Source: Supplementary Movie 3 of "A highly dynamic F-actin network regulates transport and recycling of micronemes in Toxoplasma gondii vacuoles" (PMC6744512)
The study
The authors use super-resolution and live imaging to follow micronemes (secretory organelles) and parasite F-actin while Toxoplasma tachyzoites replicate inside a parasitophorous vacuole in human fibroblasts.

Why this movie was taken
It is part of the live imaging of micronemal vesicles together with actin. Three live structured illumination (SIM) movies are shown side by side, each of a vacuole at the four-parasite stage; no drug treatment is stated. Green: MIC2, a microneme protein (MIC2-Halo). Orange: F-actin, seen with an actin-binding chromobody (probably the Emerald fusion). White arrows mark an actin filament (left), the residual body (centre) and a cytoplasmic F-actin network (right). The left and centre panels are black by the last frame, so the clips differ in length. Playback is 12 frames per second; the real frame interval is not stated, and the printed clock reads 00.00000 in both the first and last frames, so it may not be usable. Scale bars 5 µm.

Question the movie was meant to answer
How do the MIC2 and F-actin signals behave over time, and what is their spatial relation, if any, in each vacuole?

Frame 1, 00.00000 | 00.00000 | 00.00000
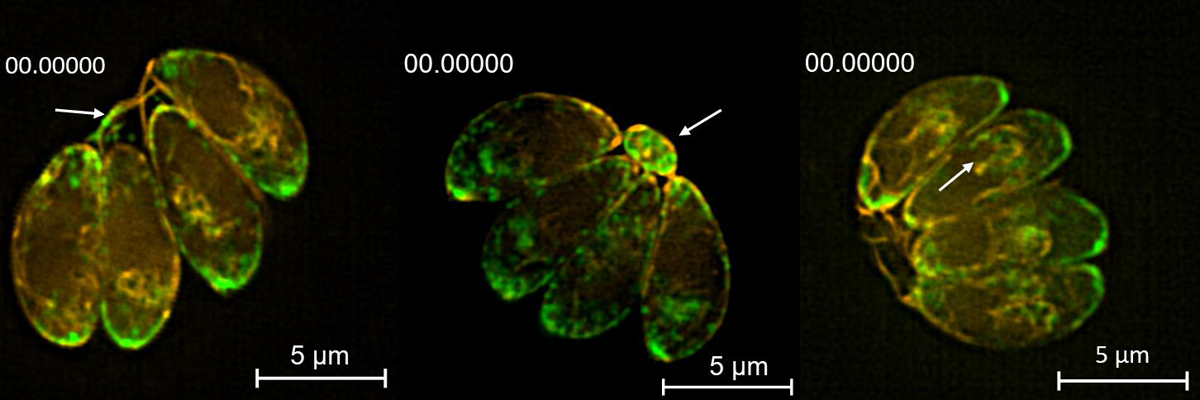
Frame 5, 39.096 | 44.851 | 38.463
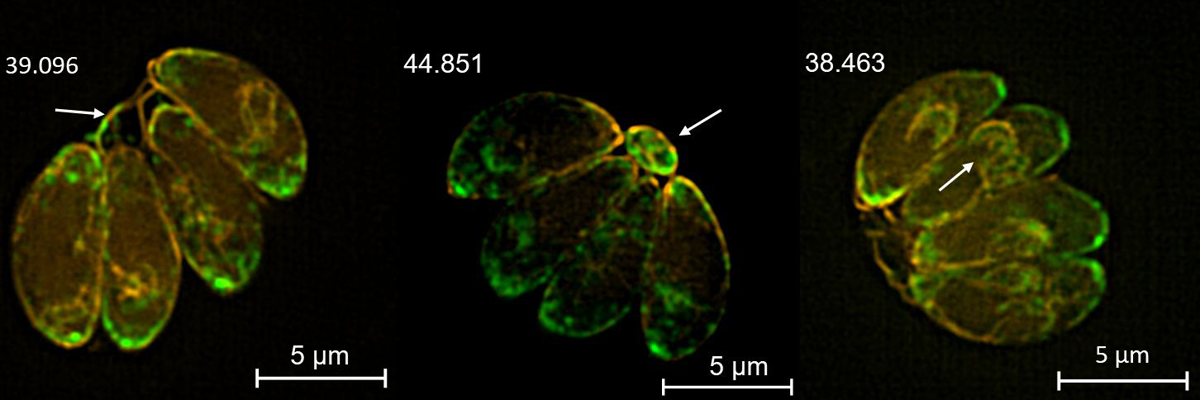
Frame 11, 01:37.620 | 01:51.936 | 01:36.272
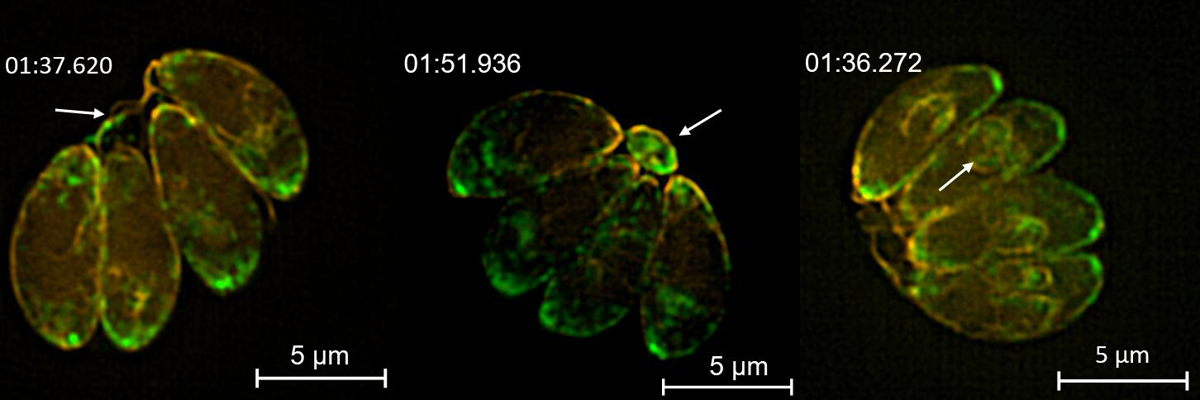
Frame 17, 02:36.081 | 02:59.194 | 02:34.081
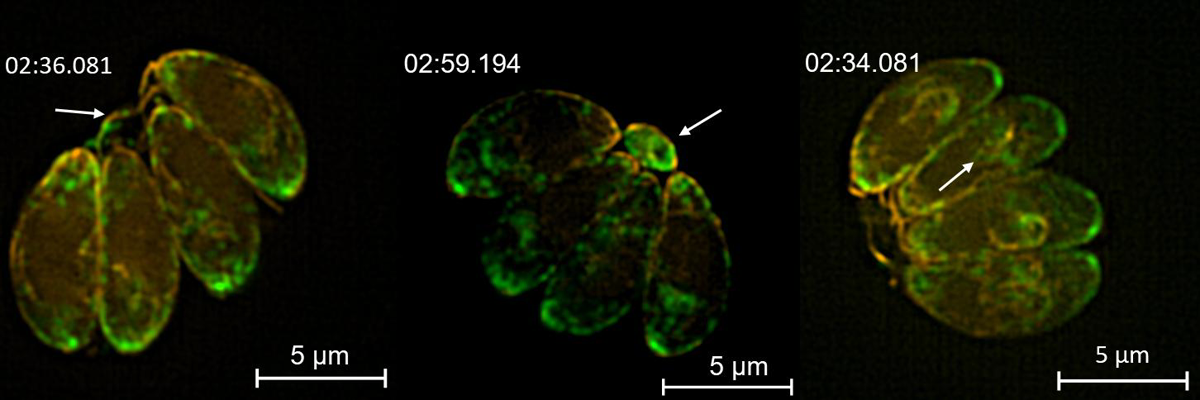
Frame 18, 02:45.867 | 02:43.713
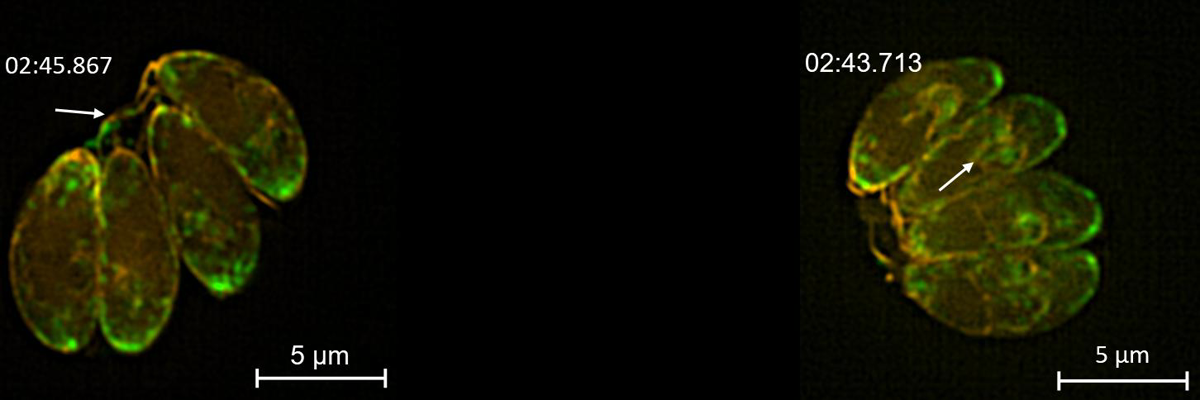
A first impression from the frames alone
MIC2 in the connection changes from a streak to a chain of beads as its actin is lost. Seen: MIC2 first coats the marked filament as a fairly smooth streak. As actin there fades, MIC2 appears as rounded blobs joined by thinner necks, clearest from about frame 21 to 40, and the chain keeps its path. The notes report patches and retention but do not link the shape to actin loss. Inference: MIC2 may lie in a thin membrane tube that actin normally keeps even; without that support the tube could pearl. Separate vesicles left stranded on a vanishing track is the main alternative. The two differ in whether sisters share a continuous membrane.

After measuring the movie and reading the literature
Adhesin beads predate actin fading; smoothness was overlap
In the one strand examined, the apparent change from a smooth streak to a string of beads comes mainly from orange actin adding to the green image: with actin subtracted, the Toxoplasma MIC2 protein is already in separate blobs while actin on the strand is still bright.

Limits first. This is one strand in one vacuole. Whether actin loss shapes MIC2 needs a membrane marker, bleaching of one bead, or cytochalasin D with MIC2; none is available here. What can be tested is the order of events.

Four Toxoplasma parasites stay joined at their basal ends by thin actin strands, one of which carries the microneme adhesin MIC2. The first reader saw a smooth MIC2 coat turn into beads as actin faded, and proposed a pearling membrane tube.

The visual impression is real. Raw green is even early and beaded late, and path actin falls by about a third beyond vacuole bleaching. But actin is drawn in orange, which contains green at about 0.63 of red. A bright strand therefore paints a smooth green line between MIC2 bodies.

Subtracting that share changes the timing. Two beads are resolved in 0 of 12 raw frames from 6 to 17, but in 12 of 12 unmixed ones. The main actin fall comes after, at frames 17-20. The gap has the colour of bare actin at frames 12-22, and the main bead is present in 40 of 40 frames. Factors of 0.5 and 0.75 give the same 12 of 12; 0.4 gives 7. Synthetic smooth streaks stayed much smoother than the real profile even with wrong factors. This meets the first reader's own refutation: beading before actin loss.

Some measurements go the other way. Beads are unresolved in frames 1-3 even after subtraction, where pixels are partly saturated. Upper-arm actin dips at frames 7-13 as the beads open, though it recovers at 14-16 with beads still apart. A MIC2-positive neck persists, and the main bead widens from about 250 to 320 nm. A weaker correlation between beading and actin remains (rho -0.40). Pearling is therefore unsupported but not excluded.

Bead 2 moves less after the bundle fades, 108 to 36 nm per frame, but other beads slow too. Parking of cargo is only a suggestion.

Of three other MIC2 movies, none shows the change in the frames viewed; Movie 5 has separate puncta beside persistent actin in 12 of 12 sampled frames. Fig. 3b prints this vacuole with arrows on separate MIC2 vesicles on bright actin, and Supplementary Fig. 4 shows punctate MIC2 in a clean channel. The nearest paper is the source itself; actin-containing tubules carrying vesicles were described earlier. What is left is mainly a caution about reading the green of a green-orange merge. I score it low.

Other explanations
1) Membrane tube pearls when actin is lost (first reader). For: persistent neck, bead 1 widening, known membrane tubules, f1-3 streak, and the f7-13 upper-arm actin dip. Against: beads apart in 12/12 frames of f6-17, including f14-16 when upper-arm actin had recovered; no clear neck thinning. Needed tests, not possible here: membrane marker, bleaching of one bead, MIC2 with cytochalasin D. Probability 0.07.
2) Vesicles stranded as the track vanishes. For: bead 2's median step falls from 108 to 36 nm per frame. Against: one bead; bead 1 (43 to 24) and an off-strand bead (64 to 41) also slow; bead 2 may swap identity with a neighbouring bead in f1-11. This concerns motion, not shape, and fits the best explanation. Probability that actin loss caused the stop: 0.3.
3) Bleaching or focus alone. For: vacuole red falls 47%. Against: path actin also falls relative to the vacuole, and the neighbouring strand stays bright. Focus not measured. Probability as sole cause 0.05.
4) Over-subtraction makes false beads. For: factor 0.4 resolves only 7/12. Against: 12/12 at 0.5, bare-actin colour in the gap, wrong-factor synthetic controls, and beads visible in the colour frames 9-16. Probability 0.03.

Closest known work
PMC6744512 (source; opened) is nearest: same vacuole and bodies, called vesicles on actin. Left over: that raw green hides the gaps, and the late frames after the actin fades.
PMC5375643 (eLife 2017; passages opened): F-actin-containing membranous tubules between parasites, vesicle movement, and punctate actin remaining after CD or act1 loss. Differs: no MIC2 in the passages read; actin, not cargo, becomes punctate.
PMC7018976 (Sci Rep 2020; passages opened): model of beaded membrane nanotubes, which says a link from cytoskeleton to beading is yet to be established. Differs: theory, no parasite.
PMC6372287, PMC6785269, PMC7880465: search abstracts only, not opened; actin regulators and MyoF in connections and transport.

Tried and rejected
Plain green as a MIC2 readout: rejected, it contains orange actin. The correlation of path actin with raw-green CV (rho -0.79) falls to -0.40 (p 0.01) after unmixing; the remainder goes the first reader's way but is confounded by bleaching and time. Neck thinning and bead elongation as pearling signs: no clear trend. First synthetic control used the same factor for mixing and unmixing, so it was repeated with wrong factors. Movie 10 as a CD test: no MIC2. Actin enrichment at puncta in Movie 5: not used, white pixels count in both channels.

